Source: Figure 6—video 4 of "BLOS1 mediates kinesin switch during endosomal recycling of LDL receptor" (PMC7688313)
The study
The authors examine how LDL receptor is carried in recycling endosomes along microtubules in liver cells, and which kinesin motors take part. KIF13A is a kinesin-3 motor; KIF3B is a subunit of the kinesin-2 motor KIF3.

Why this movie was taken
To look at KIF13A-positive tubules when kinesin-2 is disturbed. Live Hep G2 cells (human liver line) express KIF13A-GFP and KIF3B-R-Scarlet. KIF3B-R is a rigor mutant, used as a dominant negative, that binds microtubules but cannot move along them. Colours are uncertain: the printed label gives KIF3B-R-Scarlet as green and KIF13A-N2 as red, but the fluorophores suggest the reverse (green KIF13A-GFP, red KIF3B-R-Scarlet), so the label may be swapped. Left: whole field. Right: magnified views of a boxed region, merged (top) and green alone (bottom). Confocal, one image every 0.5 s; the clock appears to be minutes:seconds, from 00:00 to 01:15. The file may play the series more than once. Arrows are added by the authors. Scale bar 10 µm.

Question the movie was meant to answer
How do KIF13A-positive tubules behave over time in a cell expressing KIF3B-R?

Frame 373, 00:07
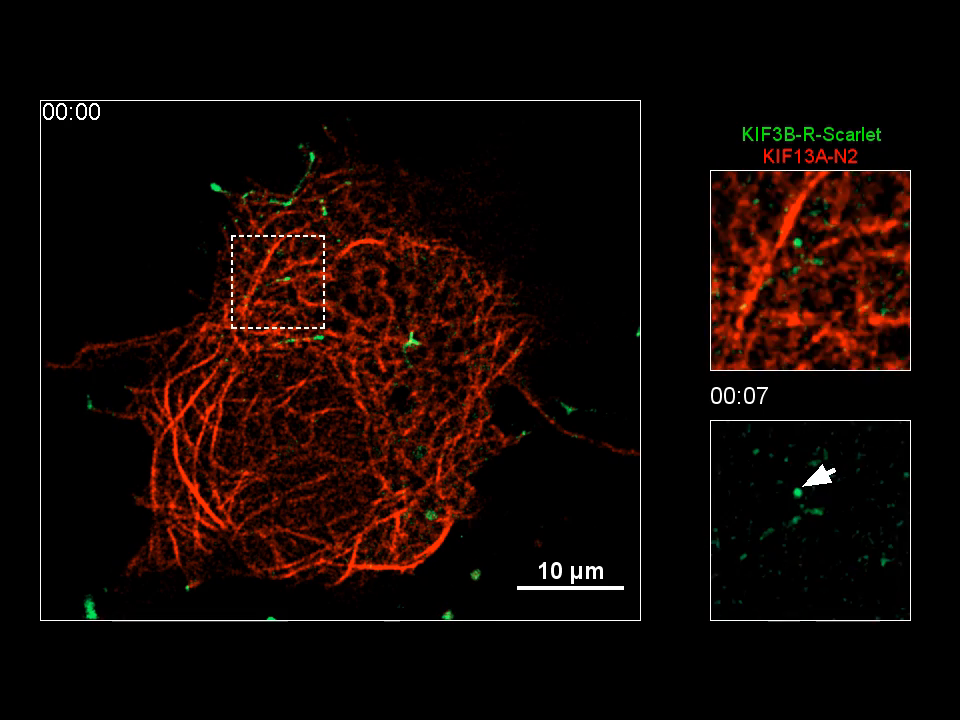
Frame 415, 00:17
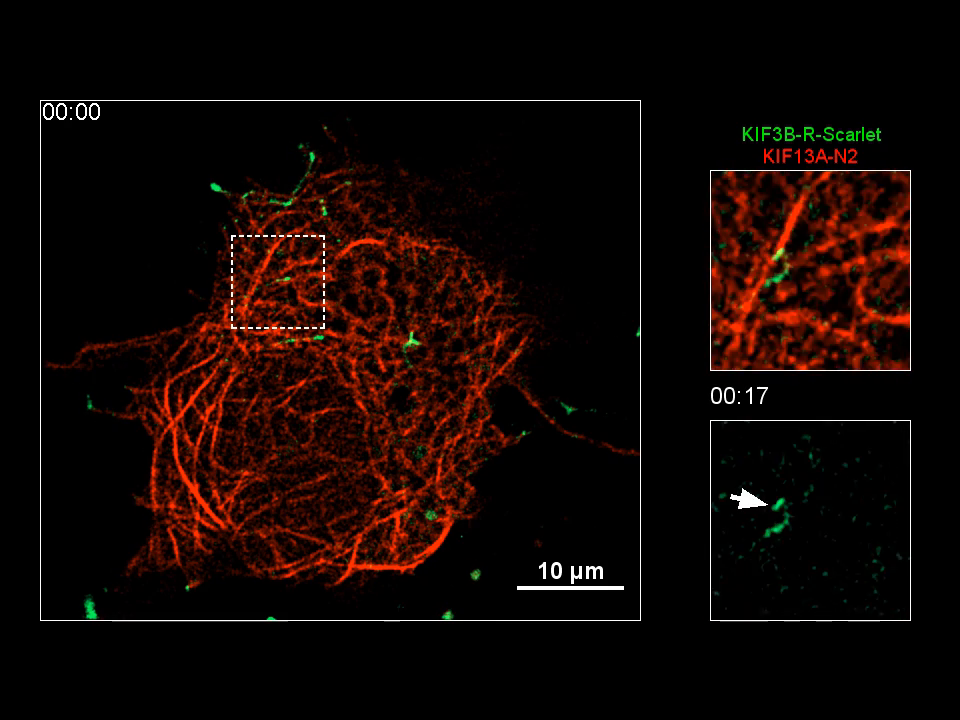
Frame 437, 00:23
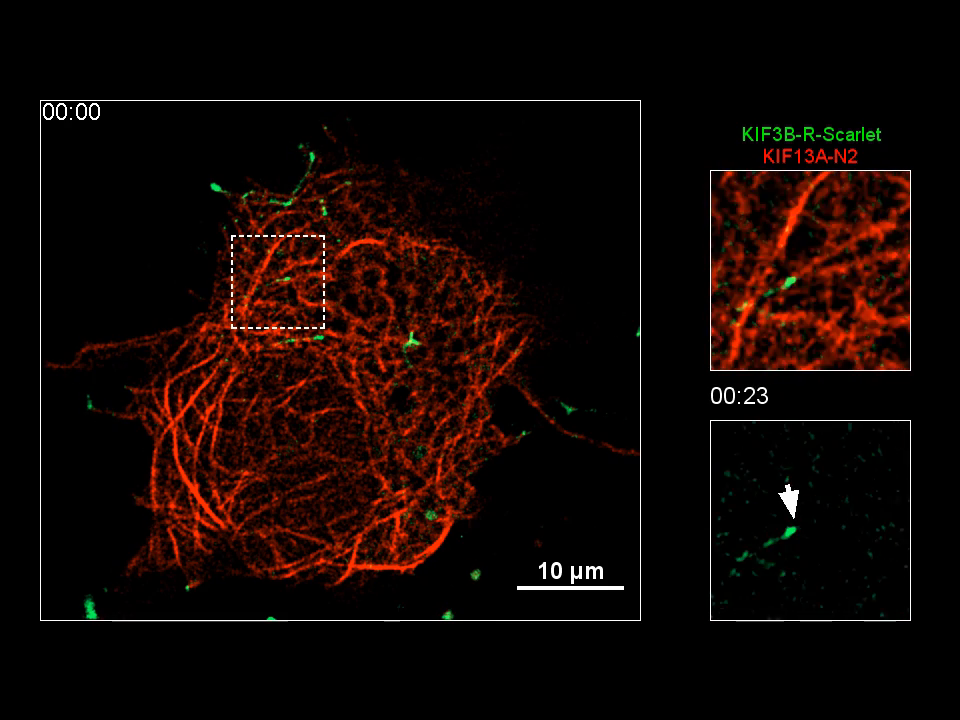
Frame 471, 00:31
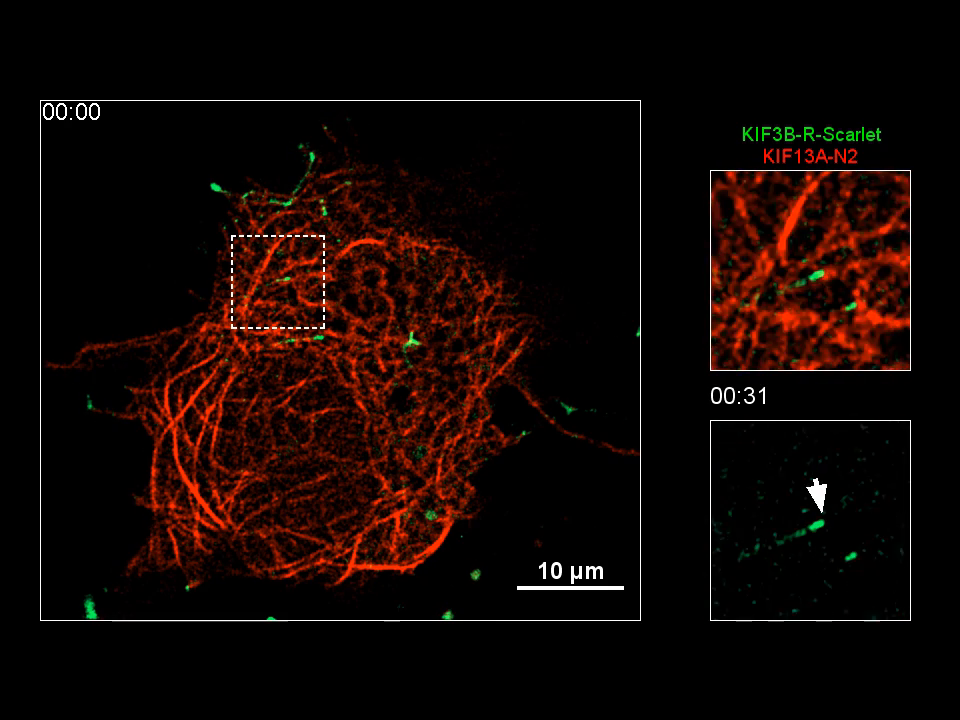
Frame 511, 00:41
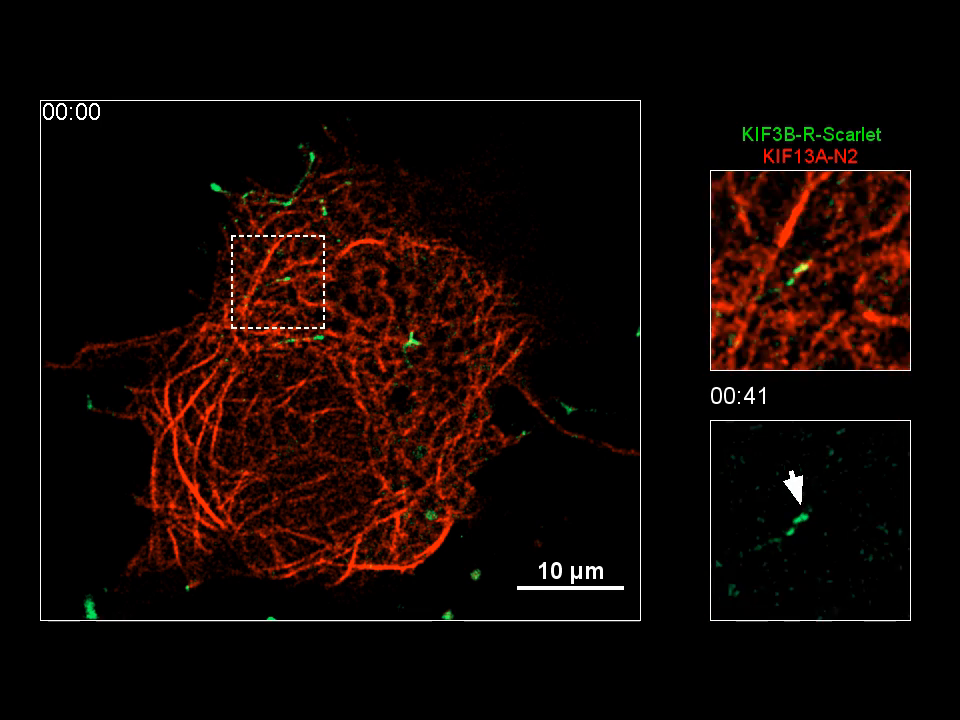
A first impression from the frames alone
A side arm or forked end appears twice at nearly the same site, about one minute apart. Seen: at 00:06 a steep second arm stands beside the old tip. At 01:06 the end is forked again, with a small bud beside the tip, and by 01:10 there is a compact spot there. The authors' arrowheads at 00:06 and 01:06 point to almost the same place in the box, within roughly 0.3 µm by eye, although the tubule folded up, re-extended and retracted in between. The earlier notes treated these as separate remodelling events. Inference: the site may be a fixed feature that makes the tubule branch whenever its end is parked there, such as a crossing microtubule, a contact with another organelle or a patch of bound motors. The first arm swung onto the bundle; the second was not seen to lengthen, so the same site need not give the same outcome.

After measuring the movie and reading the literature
Tubule end buds twice at one spot
On one tubule in one liver cell, the end splits once, and about a minute later the regrown end settles at almost the same spot and shows a brief bud; one such pair cannot show that the spot causes branching.

The evidence is one tubule in one cell with one pair of events; the tests that would show a fixed branching site (a tubulin label, many tubules, randomised positions) cannot be run on this file.

KIF13A pulls recycling endosomes into thin tubules along microtubules. Here a rigor KIF3B disturbs kinesin-2, and the boxed tubule goes out and back for 75 s. The first reader saw its end fork twice at one place and proposed a fixed feature.

The first fork is real. At 00:04.5-00:06 a steep arm rises about 0.6-0.7 µm behind the tip. Both ends coexist for about four images, then the old tip fades and the arm becomes the only end, later reaching the thick bundle. One leading end replaces another, as expected if motors on the shaft find a second track (inference, untested).

The second event is different. From 01:03 the retracting tubule, lying at a steeper angle, rests its bulbous end where the first arm stood. Signal there exceeds the 99.9th background percentile in 22 of the last 24 images and in none from 00:06.5 to 01:02.5. An open two-pronged end is clear in one image, 01:05.5. Branch-like shapes occur elsewhere too, for example at 00:50.5.

The places do match. After removing 0.16-0.20 µm of drift, arm ends agree within about 0.1 µm and bases within about 0.2 µm. The tip roams 2.7 µm, so a random match within 0.25 µm has a chance near 0.2, within 0.1 µm near 0.07, and the pair was picked after looking. The tighter figure counts against my reading.

The filament channel is mixed. Two KIF3B-R filaments converge near the site before the first fork, which favours a crossing; but no labelled filament follows the arm, and by the second event a single one runs through. The tip also came within 0.3 µm at 00:41 without forking, and grew no arm while parked for 23 s. An unlabelled microtubule or organelle is not excluded.

Another tubule in the field keeps three arms. In the KIF3A-knockdown movie one side branch withdraws and one regrows from nearly the same base, partly under an arrowhead and without a filament label; this too counts for a fixed site. Recurrence in controls was not measured.

The paper reports reversal, return on another track and failure at intersections, but in the parts read no fork or repeat site. I judge this an ordinary track switch plus a plausible, unproven return to one location.

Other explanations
1. A fixed local feature, most simply a microtubule crossing, diverts or holds the tubule here (about 30%). For: the location match; two oblique KIF3B-R filaments converge near the site in frames 347-361; the recurring branch base in KIF3A-KD (1 case); the paper's intersection model. Against: no KIF3B-R filament is seen along the steep arm, which crosses a dark gap in all six red averages; nearby filaments rearrange, and in 595-645 one oblique filament clearly runs through the site; the tip came within 0.3 µm at frame 511 and did not fork, and grew no arm while parked for about 23 s. An unlabelled microtubule is not excluded.
2. The whole second event is speckle or a passing vesicle (about 10%; about half for the one-image open fork alone). For: specks of similar size, one image. Against: signal on the patch in 22 of 24 images.
3. Contact with ER or another organelle (a form of rival 1): no marker, untestable.
4. Drift or focus: drift measured and corrected, match remains; focus cannot be checked.

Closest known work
PMC7688313 (opened) is nearest: same tubules and movie; reports repeated reversal, change of track and stalls at intersections. What is left as new is only the side arm itself and its near-coincidence with the later bud, one pair. PMC9081326 (opened, passages): review of KIF13A and recycling tubules; measures tubule length and skeleton branches; no repeat branch sites in the passages read. PMC8355327 (opened, passages): ER junctions, argues that bent two-way junctions need a third element such as a contact site or microtubule; different organelle. PMC5482975, PMC10645962, PMC3965211, PMC5461480 (search results only, not opened): vesicles circumventing obstacles along microtubules, cargo traffic jams, and motors or liposomes at filament intersections; not endosomal tubules.

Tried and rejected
Skeleton branch detection over 150 images: rejected because it missed the obvious 365-371 fork. Drift as the cause of the match: rejected after registration with a shifted-image control. A first registration used a wrong panel offset, redone. A KIF3B-R filament along the arm: not seen in six time-averaged red images. "Forks whenever the tip is parked there": contradicted by frame 511 and by the long dwell. Forks being special to this tubule: another tubule in the field keeps a three-armed shape after two tubules meet, frames 161-301. Not run: a randomisation test, since there is only one pair of events.

